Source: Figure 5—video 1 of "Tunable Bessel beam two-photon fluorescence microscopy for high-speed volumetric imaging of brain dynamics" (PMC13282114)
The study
The authors build a two-photon microscope with an adjustable, axially elongated Bessel focus, so that one 2D scan records a projection of a whole volume, and use it to film blood flow, neurons and microglia in living mouse brain.

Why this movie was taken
It tests volumetric imaging combined with targeted damage. In an anaesthetised CX3CR1-GFP mouse (GFP in microglia) with a cranial window, one microglial cell was ablated with a focused 900 nm laser (about 60 mW, 5 s, 70 µm below the dura). Imaging followed for about 10 min at 15 volumes per second; the file has far fewer frames, so it is subsampled. Vessels were labelled with dextran–Rhodamine B. Colours are not defined in the caption; probably orange-white is microglia and blue the vessel channel. Each frame is a projection of 200×200×120 µm (field about 200 µm wide). The opening is labelled "Raw Data"; images were also denoised with a neural network and deconvolved, and later frames look processed. A clock is printed at the end. The scale bar value is not given.

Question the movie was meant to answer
What do surrounding microglia, their cell bodies and processes, do after one microglial cell is ablated, and when and where?

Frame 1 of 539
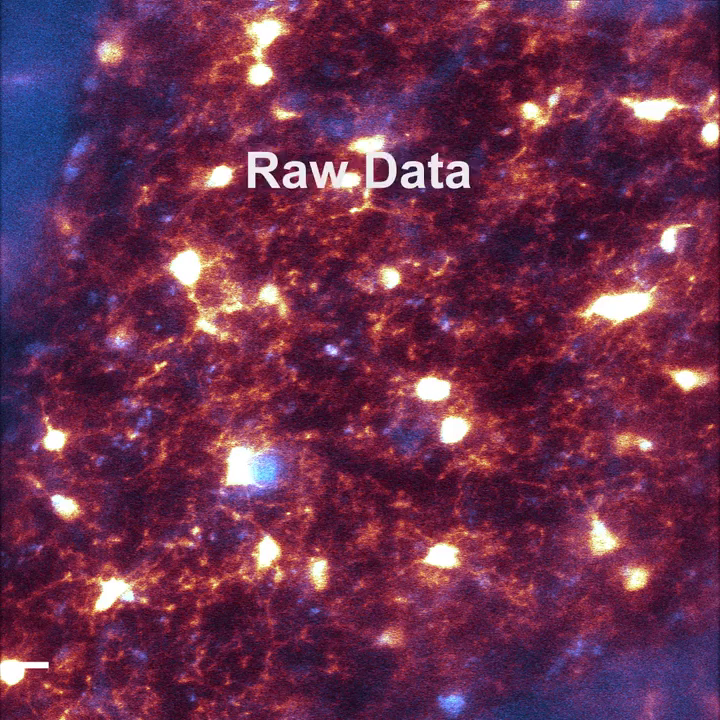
Microglia, the brain's resident immune cells, tile this block of living mouse cortex: about two dozen GFP-filled cell bodies sit apart from one another, with a faint meshwork of fine branches filling the tissue between them. Because 120 µm of depth is collapsed into one image, branches of cells at different depths overlap, and somata that look paired may not touch. The dextran-filled plasma probably accounts for the broad vessels along two margins of the field, where microglial branches are sparse.

In healthy cortex, microglial somata stay mostly in place while their processes extend and retract over minutes, sampling neurons, synapses and vessels. Injured cells leak ATP, and its breakdown product ADP acts on microglial P2Y12 receptors, drawing processes toward the damage. Ablating one microglial cell tests which neighbours respond, how quickly and from how far.

For now most cells look like surveying microglia, with compact somata and branches showing no obvious shared direction. One very bright, blocky cell body has a rounded patch of vessel-channel signal, about 8 µm wide, against it. The patch is probably a small vessel running through the depth of the block and seen end-on; leaked dextran or autofluorescent material would look similar. The cell beside it could be a microglial cell sitting on the vessel or a perivascular macrophage, since both carry GFP in CX3CR1-GFP mice (PMC12216979). One frame cannot show where the laser was aimed or whether ablation has already happened.

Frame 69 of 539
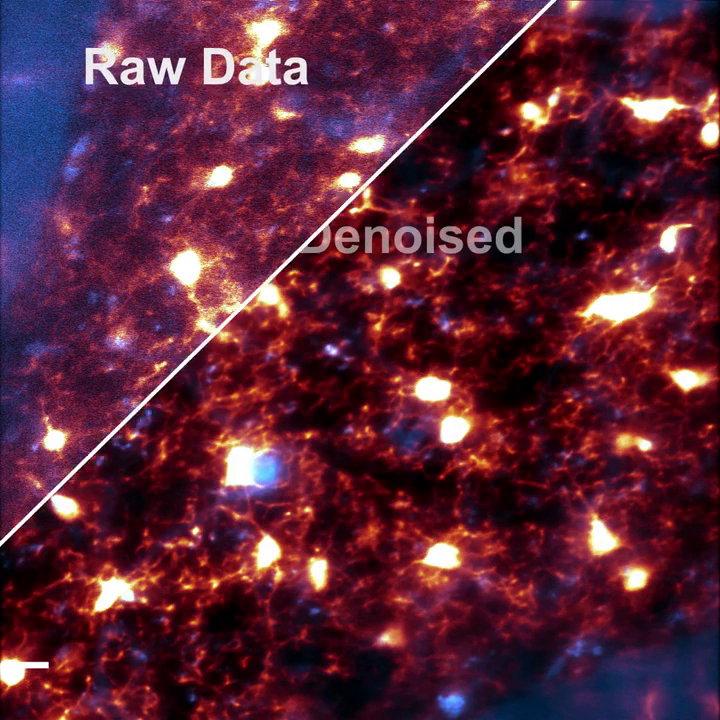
The microglia have not changed: every soma keeps its place and shape, and no branches turn toward a common point. The darker background and crisper processes come from the switch to denoised data, not from cells gaining GFP or growing. One moment is being held on screen, because even the noise does not change, so this stillness says nothing about how quickly microglia respond.

The denoised part does show their resting architecture better. Thin, crooked branches from neighbouring cells fill most of the tissue between somata, leaving small dark pockets that are probably occupied by neuronal cell bodies or other unlabelled structures. With branches already so close to most points, microglia could reach a small injury by redirecting processes without moving their somata.

Beside the blocky soma, the vessel-channel signal remains a compact, rounded patch, as expected of a vessel seen end-on. It shows no spread that would indicate leaking plasma, but a held image could not reveal one. The ablation site and time remain unsettled.

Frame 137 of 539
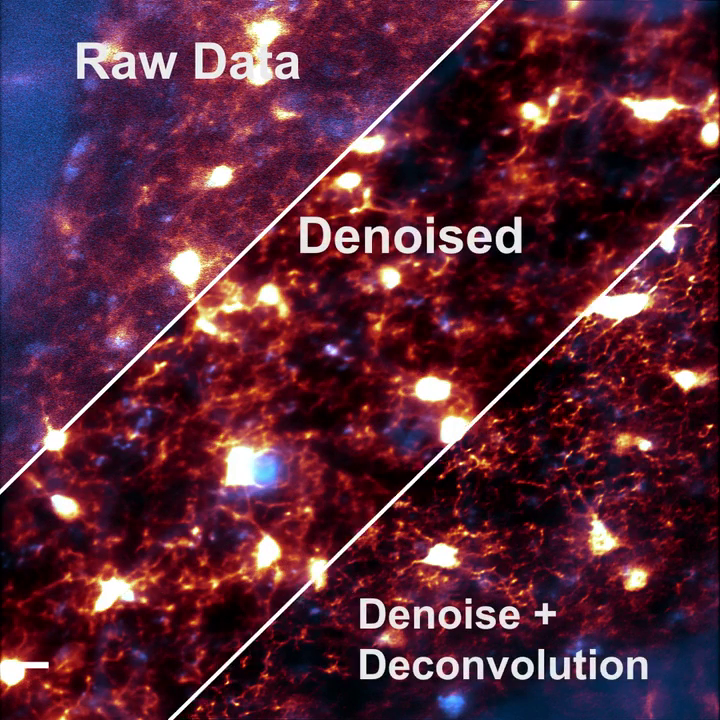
The microglia still show no response: somata keep their positions and outlines, branches keep their paths, and the vessel-channel patch beside the blocky soma neither spreads nor fades. The same moment is still being held while deconvolution is revealed, so it cannot tell us whether microglia wait before reacting.

Where deconvolution has been applied, the resting cells' architecture is clearer. Fine, crooked branches emerge from several sides of the somata and split into a lacy mesh, without a shared lean toward any one point. That roughly even spread is typical of surveying microglia, and it gives a baseline: a response to injury should appear as branches on the facing side lengthening toward the damage, perhaps while others retract.

The broken, beaded look of some branches and the mottling inside somata appear only with deconvolution, so they should not be read as degenerating processes or vacuoles.

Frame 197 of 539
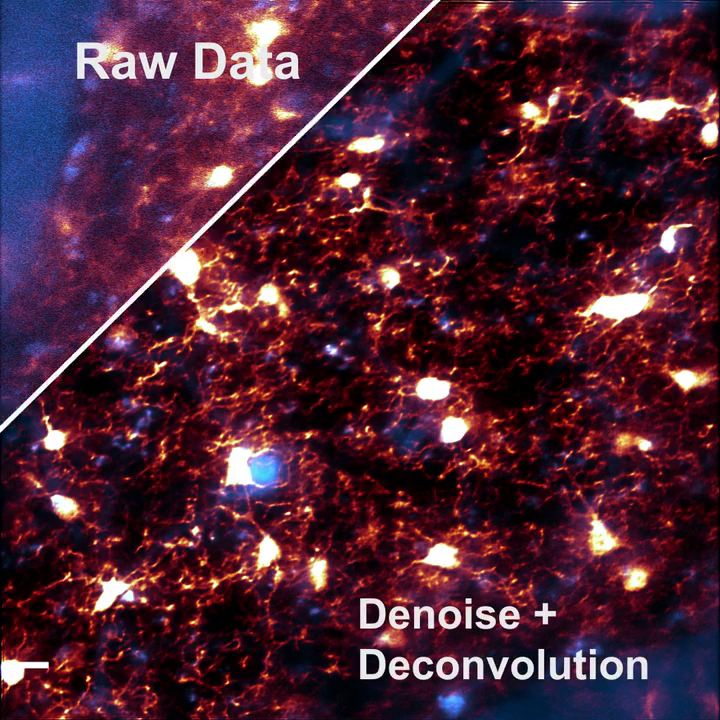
The microglia still show no response: no soma shifts and no branch takes a new path as deconvolution spreads across most of the field, because the same moment is still held. The apparent thinning of processes is therefore sharper rendering, not retraction.

What is new is a clearer view of the blocky soma. The vessel-channel patch stays compact and rounded against it, and fine GFP-filled strands curve around the patch's far side. Part of that rim was already faintly visible before deconvolution, so it is unlikely to be only a processing halo. It fits a cell on a vessel, extending thin processes around the wall, although wrapping of some other object cannot be excluded. Fine branches between this cell and its nearest neighbour look like ordinary surveying branches.

Elsewhere, branches remain spread around their somata with no field-wide lean, so nothing yet shows where an injury might be.

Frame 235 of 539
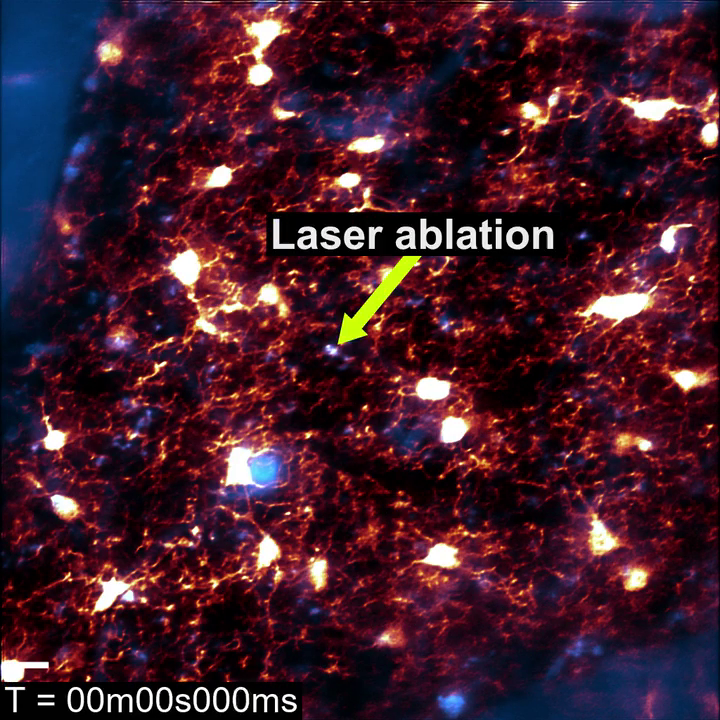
The damage now has a location: the ablation mark points to a small speck near the middle of the field, about 40 µm from the blocky soma, whose adjoining patch is probably a vessel. The clock reads zero and the microglia have not moved, so this is the baseline for the response.

The marked site contains no large GFP-filled soma, only compact spots with signal in both channels, in a pocket with few bright branches. Focused laser injury of cortex leaves an autofluorescent core that marks the damage (PMC7769883), so the speck is probably what remains of the target and the exposure has probably already happened. The intact cell was never shown, however, and the speck was present throughout the held image.

Three neighbouring somata lie about 23, 26 and 30 µm away in projection, on different sides, and their branches show no common aim toward the speck. In other cortical laser injuries, processes advance on average about 1.2–2.6 µm per minute (PMC6513965), so those already near the pocket should arrive first.

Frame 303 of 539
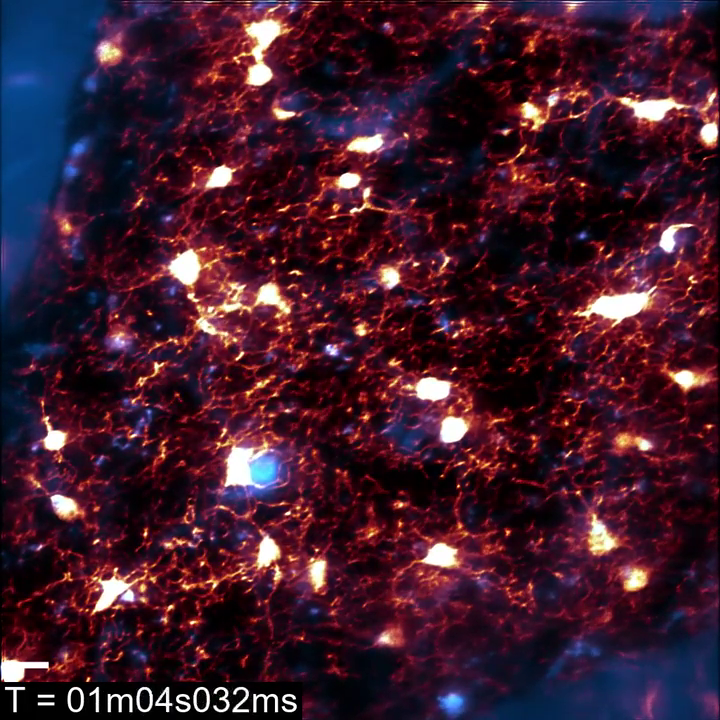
Microglia begin to respond within the first minute: fine processes on every side of the injury move inward, while the somata stay put. The movement averages roughly 1 µm per minute between about 5 and 20 µm from the speck, weakens by 20–25 µm and is barely detectable beyond 30 µm. It is therefore a local, coordinated turn of several cells' arbors rather than random surveillance. Neighbouring somata 23–30 µm away shift by less than 0.2 µm, so the processes are moving and the tissue is not simply collapsing inward.

One tip stands out. A GFP-bright swelling gathers about 13 µm from the speck by 13 seconds and travels to about 10 µm by 64 seconds, nearly 4 µm per minute. Other cortical microglia thicken their bulbous endings as they approach laser damage, with peak speeds near 5 µm per minute (PMC4424843), so this is probably an advancing process tip filling with cytoplasm. Its parent soma cannot be traced in the projection.

The speck keeps its size and place, and no ring has closed around it. The soma about 26 µm away was hidden by the ablation arrow, so it is not a newly arrived cell. So early an onset fits a fast-diffusing cue such as ATP/ADP, though none is measured here.

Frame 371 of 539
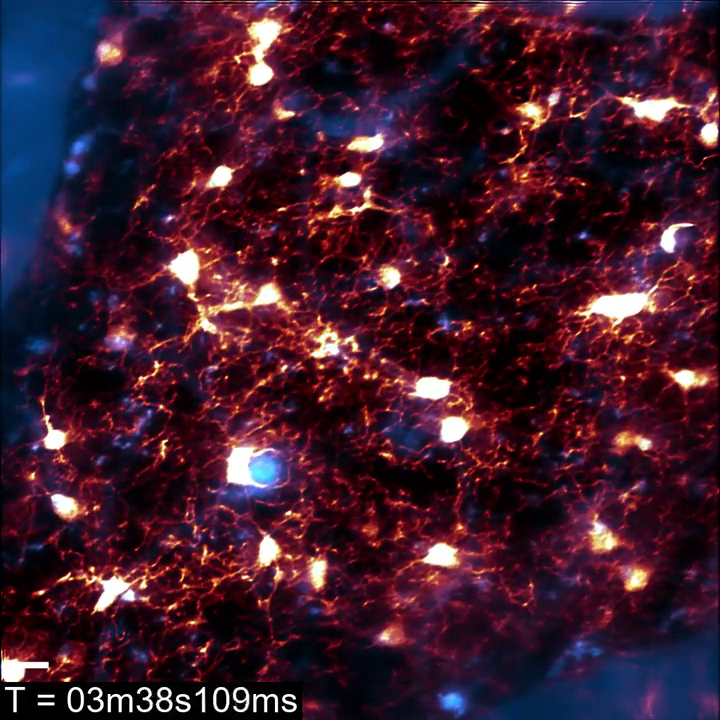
Neighbouring microglia close in on the injury as a contracting ring of process tips, while their somata stay put. Processes start from several sides and the moving zone shrinks inward: by about 2 min 20 s little inward motion remains beyond 16 µm, while tips within 10 µm are still advancing. The swelling seen in the first minute keeps approaching, splits into two lobes about 8 µm from the speck near 2 min 10 s, and then joins the gathering cluster, which supports its being an advancing tip. Along the line to the nearest soma, about 23 µm away, another bright tip travels from roughly 14 to 4 µm between about 1 min 20 s and 3 min 30 s. From the opposite side, a tip runs from the edge of the soma 30 µm away to about 12 µm from the speck by 3 minutes. Both advance at around 4–5 µm per minute, so more than one cell probably contributes.

By 3 min 38 s the tips form a lobed cluster about 12 µm wide around and over the speck. Its branched shape with dark gaps favours gathered processes over debris brightening on its own. The zone 15–20 µm out grows dimmer as the centre fills, as expected if existing branches were redirected rather than new ones added everywhere. An ATP/ADP gradient read by P2Y12 could guide this, and surrounding the debris could shield healthy tissue; neither is tested here.

On the far side of the nearest soma, a lacy mesh resolves into one straighter branch without clear GFP loss, so withdrawal there is uncertain. Cells beyond about 30 µm show no shared turn.

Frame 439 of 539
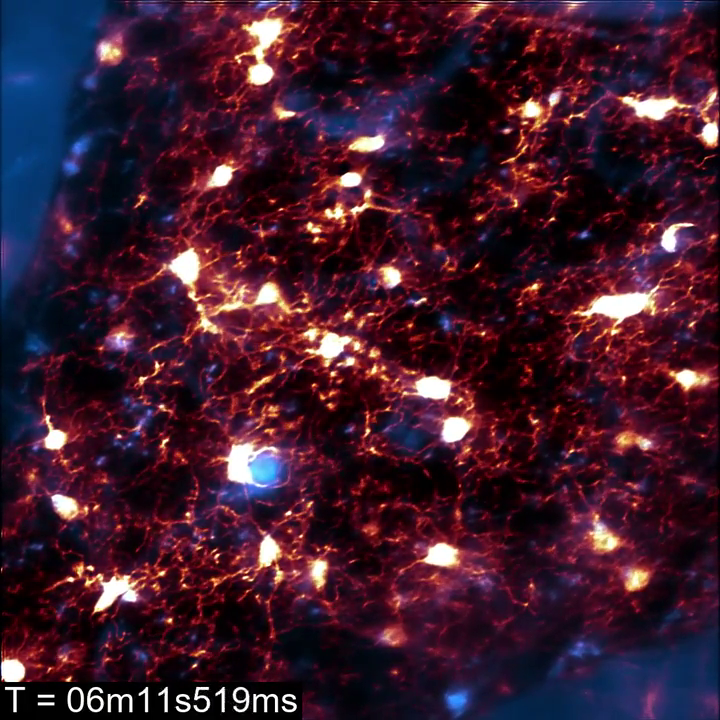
The microglial processes have packed together over the injury, turning an open cluster into a dense plug. The dark gaps between the lobes fill mostly by about 4 min 54 s, and the GFP-bright core goes on widening a little to about 7–8 µm by 5 min 50 s before levelling off. The core is as large as a soma, but it grew in place and no neighbouring soma is missing, so it is probably merged process tips rather than a cell that moved in. Saturated signal could hide remaining gaps.

Coordinated inward movement has nearly stopped, to below 0.2 µm per minute, so the fast wave of recruitment is over. Swollen, bead-like endings persist around the core and extend toward the soma about 30 µm away on the opposite side from the nearest one, suggesting that cells on both sides contribute. The slowing may mean the first processes have covered the debris and are limiting further ATP/ADP spread, though this movie does not measure those signals.

A more distant branch may now be joining. Bright swellings build up 34–39 µm from the injury, near a soma about 48 µm away, and the leading edge of the inner group moves from about 33 to 30 µm. One slow branch could still be ordinary surveillance.

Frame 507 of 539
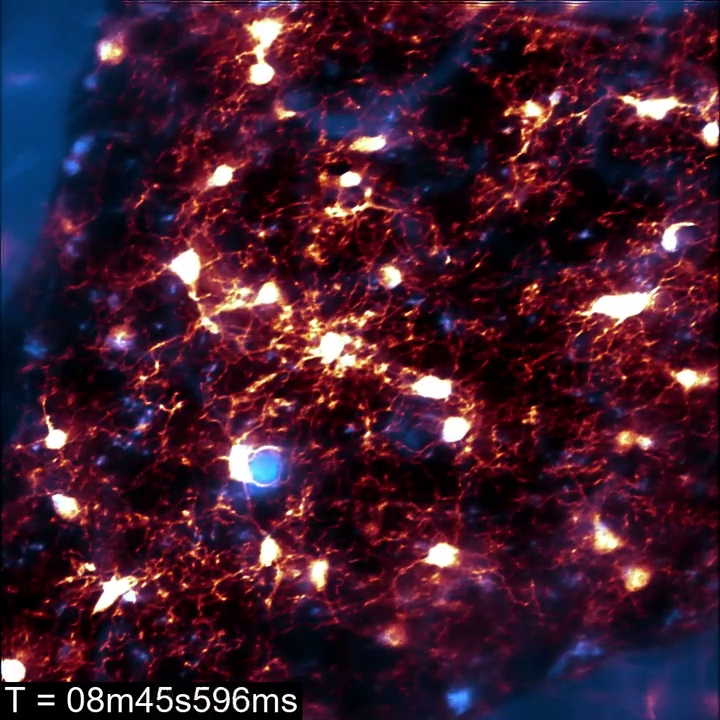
Microglia keep adding process material around the injury, so the response did not end when the core stopped growing. The dense plug stays about 8 µm wide until late in this interval, but GFP-bright branches around it thicken and join into a starburst. This is clear by about 7 min 28 s and fuller at 8 min 46 s, reaching roughly 10–15 µm from the core and farther toward the nearest soma. Coordinated inward movement remains slight, so the brightening is not another fast wave. Later tips may be creeping in and stacking behind a filled centre, or cytoplasm may be flowing into branches already in place. Either way, my suggestion that early arrivals had already limited the ATP/ADP signal is weaker. Bridges toward somata on both sides support several contributors, though projection cannot prove the connections. All somata hold their positions, so the cells respond by reshaping their arbors.

The more distant branch continues inward: its leading edge goes from about 30 to 26–27 µm from the injury, breaking into a branched, swollen end as it advances. That strengthens the case that a cell nearly 50 µm away is contributing late.

Beside the blocky soma, the GFP rim around the vessel-channel patch does not become brighter overall, so there is no sign of progressive engulfment there.

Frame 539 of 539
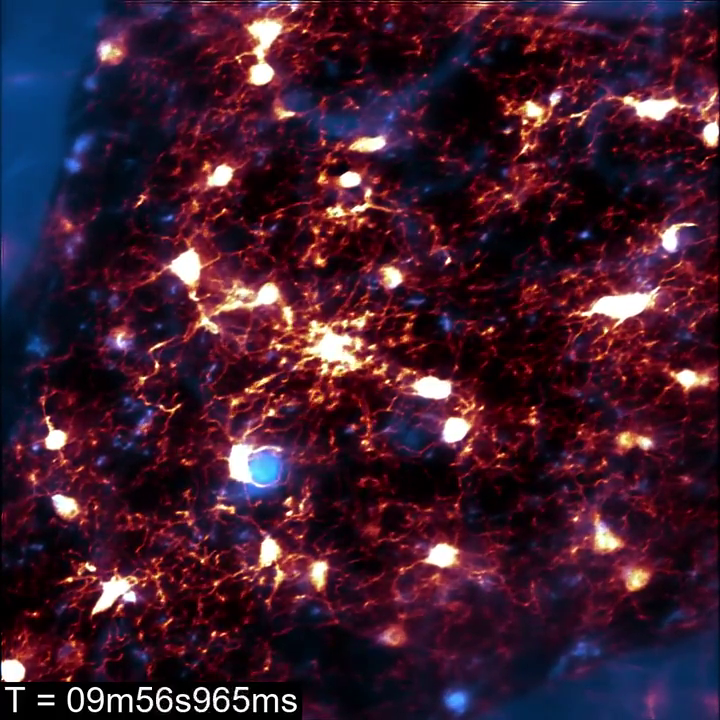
Microglia make the plug over the injury larger by fusing it with the swellings packed against it. From about 8 min 45 s to the end at 9 min 57 s, the solid GFP-bright core widens from roughly 8 to 10 µm as neighbouring lobes merge into its edge, so its earlier plateau was a pause, though saturation blurs the boundary. The surrounding starburst does not empty as this happens: GFP signal 5–15 µm from the injury still rises. Material is therefore still accumulating, rather than the existing branches simply being drawn inward.

The two sides differ. Toward the nearest soma the bridge brightens, and that cell ends with one thick, swollen process aimed at the injury. Toward the soma on the opposite side the outer beads become smaller, which could mean that their contents moved inward or that some branches retracted. The more distant branch keeps coming, its leading edge now about 24 µm from the injury.

All the neighbouring somata remain in place, shifting by less than about 0.6 µm over ten minutes, and arbors beyond about 40 µm show no shared turn. The visible response is therefore process recruitment without soma migration: fast and strongest within about 25 µm, slower and sparser farther out. That fits a short-range ATP/ADP cue, but neither the signal nor debris engulfment is measured here. The rim around the blocky soma's patch is unchanged.

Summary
Microglia survey cortex with fine, branched processes while their somata stay largely still, so neighbours can reach a small injury by redirecting branches. In other work, damaged cells release ATP; ADP formed from it activates P2Y12, and mice lacking P2Y12 still orient processes toward a laser injury but converge poorly (PMC7769883). This movie measures none of these signals. The opening holds one moment while the image processing is revealed. At time zero, the marked site is a small dual-channel speck without a large GFP-filled soma. Within the first minute, processes on all sides move inward at roughly 1 µm per minute on average, and single bright tips travel at about 3–5 µm per minute. The moving zone contracts until tips form a lobed cluster over the speck by 3 min 38 s. The core is mostly filled by about 4 min 54 s and levels off near 7–8 µm by 5 min 50 s. Coordinated movement is then slight, but surrounding branches brighten into a starburst until the end. After about 8 min 45 s the core widens again, to about 10 µm, by merging with adjacent swellings. Neighbouring somata remain in place.

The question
Neighbouring microglia send processes to the damage and pack them around and over it, without visibly moving their cell bodies (shifts below about 0.6 µm). The response starts within the first minute on every side. The fast wave draws mainly on processes within about 25 µm in projection and is over by about 3 min 40 s. Beyond 30 µm there is no shared turn, apart from one branch that advances later. The movie answers this largely: location and timing of gathering are clear in frames 303, 371, 439, 507 and 539, but the laser exposure and intact target are not shown. Projection prevents most processes from being assigned to particular cells, and there is no unablated control or recording before injury. Debris engulfment and the chemical cue remain untested.

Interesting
1. The response has two phases. Processes rush inward until about 3 min 40 s; afterwards inward movement falls below 0.2 µm per minute, yet GFP signal 5–10 µm from the injury more than doubles by 9 min 57 s. Later growth may come from cytoplasm filling branches already in place, or from slow stacking of late arrivals. Confidence is moderate, because saturation and overlap can hide motion. Unsaturated 3D imaging with a membrane label and sparsely, differently labelled microglia could test this.

2. One distant branch responds late. Swellings build up 34–39 µm from the injury, near a soma about 48 µm away, and their leading edge advances from about 33 to 24 µm between 4 and 10 minutes, about 1.5 µm per minute. It could be a delayed response to a spreading signal; other work reports movement beyond 50 µm that outlasts local convergence (PMC7769883). Confidence is low to moderate, since a single branch could be surveying. Pre-injury recordings, sham exposures, an ATP sensor and P2Y12 blockade could distinguish these.

3. The blocky cell about 40 µm from the injury curves GFP-filled strands around a rounded vessel-channel patch 8–9 µm wide. The patch stays bright and the rim does not grow over ten minutes, so it is probably a vessel seen end-on with a resident microglial cell or perivascular macrophage, rather than debris being engulfed. Confidence is moderate. Raw z-stacks and a perivascular macrophage marker such as CD206 would settle it.

